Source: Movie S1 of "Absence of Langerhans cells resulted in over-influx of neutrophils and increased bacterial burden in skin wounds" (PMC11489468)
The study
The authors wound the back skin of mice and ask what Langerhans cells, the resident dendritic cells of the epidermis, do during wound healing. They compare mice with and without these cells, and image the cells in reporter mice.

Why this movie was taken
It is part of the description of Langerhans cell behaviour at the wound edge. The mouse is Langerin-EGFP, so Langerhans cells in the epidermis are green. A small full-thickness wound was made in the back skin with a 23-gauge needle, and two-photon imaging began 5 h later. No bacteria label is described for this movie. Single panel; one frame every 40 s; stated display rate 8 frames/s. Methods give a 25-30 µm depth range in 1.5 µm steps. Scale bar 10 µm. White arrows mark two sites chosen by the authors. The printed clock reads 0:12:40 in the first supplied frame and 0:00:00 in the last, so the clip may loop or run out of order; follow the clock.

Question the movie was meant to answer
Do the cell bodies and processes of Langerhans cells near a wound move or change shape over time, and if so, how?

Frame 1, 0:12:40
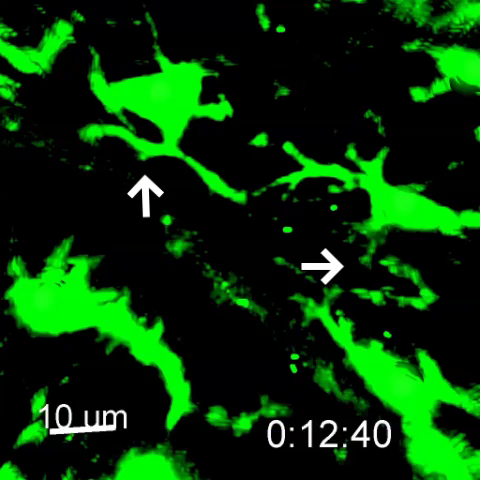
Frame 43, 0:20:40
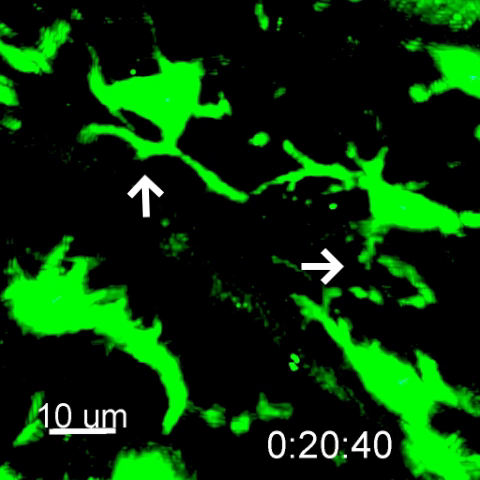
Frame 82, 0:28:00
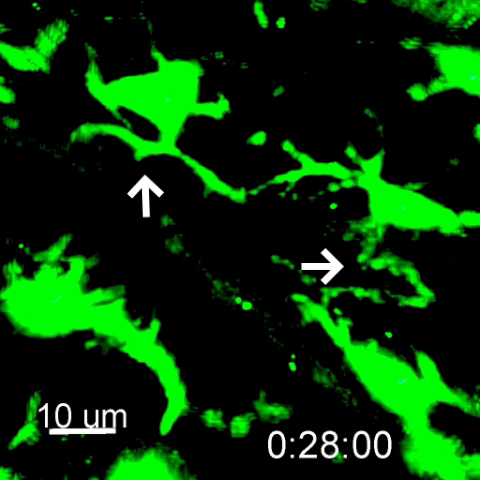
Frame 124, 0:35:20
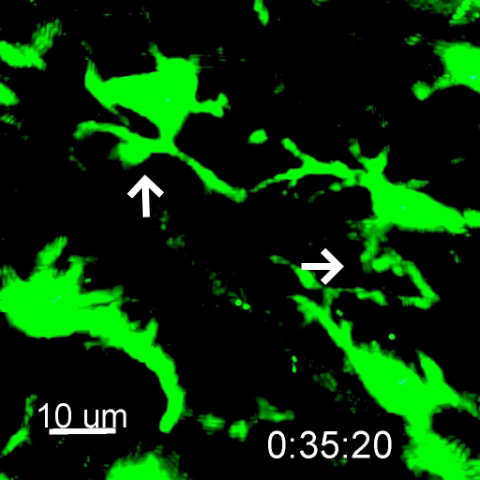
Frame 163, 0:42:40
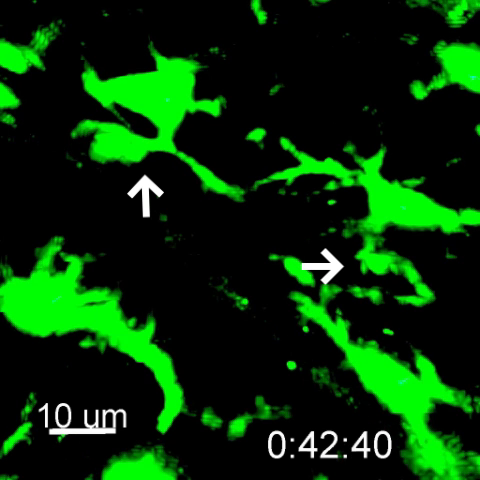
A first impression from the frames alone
Three separate dendritic sites start to swell within about 5 min of each other. Frames: the loop's near end brightens and meets the upper cell's process at 0:25:20. The first arrow's fork has a nub at 0:28:00 and a knob by 0:30:00. The bead appears as a compact body by 0:30:00. The sites are tens of micrometres apart and at least two belong to different cells, yet the preceding minutes show only thin, flickering processes. Inference: a shared tissue cue, such as ATP, a calcium wave or released debris, may have reached several anchored cells at once. A small shared depth step is the main alternative, but cell bodies and neighbouring branches do not visibly change at the same time. Three events in one field could also coincide by chance.

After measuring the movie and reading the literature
Three skin immune-cell swellings start within minutes
In one movie of wounded mouse skin, three of about six spots where skin immune cells swelled began within about 3.5 minutes of each other, which chance alone would often produce and which came as the tissue itself began to shift, so a shared signal is not shown.

Langerhans cells at a needle wound are anchored, but their processes change shape. The first reader saw three places begin to swell within about five minutes and suspected a shared tissue cue. Tests that could settle this cannot be run: there are no raw z-stacks, no calcium reporter and no second multi-cell or unwounded movie. Movie S2 shows one cell.

The swellings are there. After registration the fork of the first arrow's cell is flat, then rises from 164 to 252, 365 and 415 in successive 40 s states from 0:28:40. A bead beside the second arrow jumps from 125 to 214 at 0:28:00. The loop's near end crosses threshold at 0:25:20, but as a noisy ramp that may start several minutes earlier. Bead and loop are about 12 µm apart and adjoin branches of one lower cell, so three sites may mean two cells.

Is the timing special? I searched the registered field for every lasting new bright site. Six were found, or five with a stricter filter; three start at 25.3-28.7 min and the others at 34, 36 and 53 min. Uniform random starts give a cluster this tight 24% of the time, or 14% with five sites. Half-growth is reached at 30, 39 and 45 min, so the three do not grow in step. Against my reading, half the sites do share the window, and two sharp jumps come 40 s apart. With so few sites, chance is not proven either.

The claim that nothing else changed is wrong. Leaving out the three sites, whole-field change nearly doubles between 22.7 and 29.3 min, and the field spreads by about 1.7% by 30 min. This could be a depth shift or real stretch; a flat rendering cannot tell. It is unlikely to explain everything, because the loop keeps growing when the field reverses and the first cell's body hardly changes.

My reading is independent local growth, with chance, selection and perhaps tissue motion making three starts look coordinated. What is seen is lasting swelling and its start times in one field. The cause, and whether anything is engulfed, are untested.

The paper already calls the arrowed structures newly protruded, wrapping dendrites and plots dendrite movement per cell; its supplementary figures contain no live imaging. Engulfment by a single dendrite after damage is known in fish Langerhans cells. What remains new is a small timing cluster. Start times across many fields, with raw depth data, would decide whether it matters.

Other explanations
A. Tissue movement or a shared depth/perspective change set the apparent common start (0.28). For: scene-wide change and spreading begin at 26-29 min; a larger movement starts near 50 min, close to the lower-tip start at 53.3 min. Against: spreading is only about 1.7% by 30 min; the loop's threshold crossing precedes sustained spreading; the first arrow's body hardly changes; growth is not undone on reversal. The flat rendering cannot separate z-shift from stretch.

B. Shared chemical cue such as ATP, a calcium wave or debris (0.13). For: two jumps 40 s apart, about 32 µm apart. Against: no cue is imaged; 3 of 6 sites start 5 to 25 min later; a top-left process shrinks in the same minutes.

C. Light or anaesthesia injury (0.04). For: rounded bodies accumulate. Against: thin processes persist. No light-dose control.

Engulfment of a large particle at each site fits the authors' reading but is untested: the swellings are saturated and solid, with no cargo label or visible hole.

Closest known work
PMC11489468 (source; passages read): already describes the arrowed structures. It does not compare their start times.

PMC12516128 (passages read), nearest outside work: zebrafish Langerhans cells engulf laser-made debris with a single long dendrite while retracting others (82.5% of events). Same: local dendrite response after damage. Differs: fish, labelled debris, no between-cell timing in the passages read.

PMC10110399 (passages read): fish Langerhans cells engulf axon debris; no between-cell timing in the passages read.

PMC2583051 (passages read): resting mouse ear Langerhans cells are sessile with occasional dendrite extension-retraction; no wound.

PMC12154774 (passages read): mouse Langerin-EGFP cells show 'synchronized' spatial disorganization at 46 h, not minutes.

Searches on keratinocyte calcium/ATP and microglial swelling gave no direct match in titles or openings.

Left as new: only the start times in one field, with 3 of 6 close together, which chance can explain.

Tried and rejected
Splicing or repeated frames: rejected. Drift of sites through boxes: rejected; starts persist after registration. First bead box misplaced, giving a false start of 36.7 min; corrected. Tile-based scale fit failed its positive control (2% read as 0.6%); replaced by direct registration (fixed offset about -0.36%). Scale-bar tilt measurement found nothing and was not used. My earlier list of two top-left bodies starting at 49-55 min came from fixed boxes without scale correction; after registration one top-left site starts at 34.0 min and the other is not detected, so that list is withdrawn. Pure z-step as the whole explanation: disfavoured, not excluded. Movie S2 as a control: unsuitable.

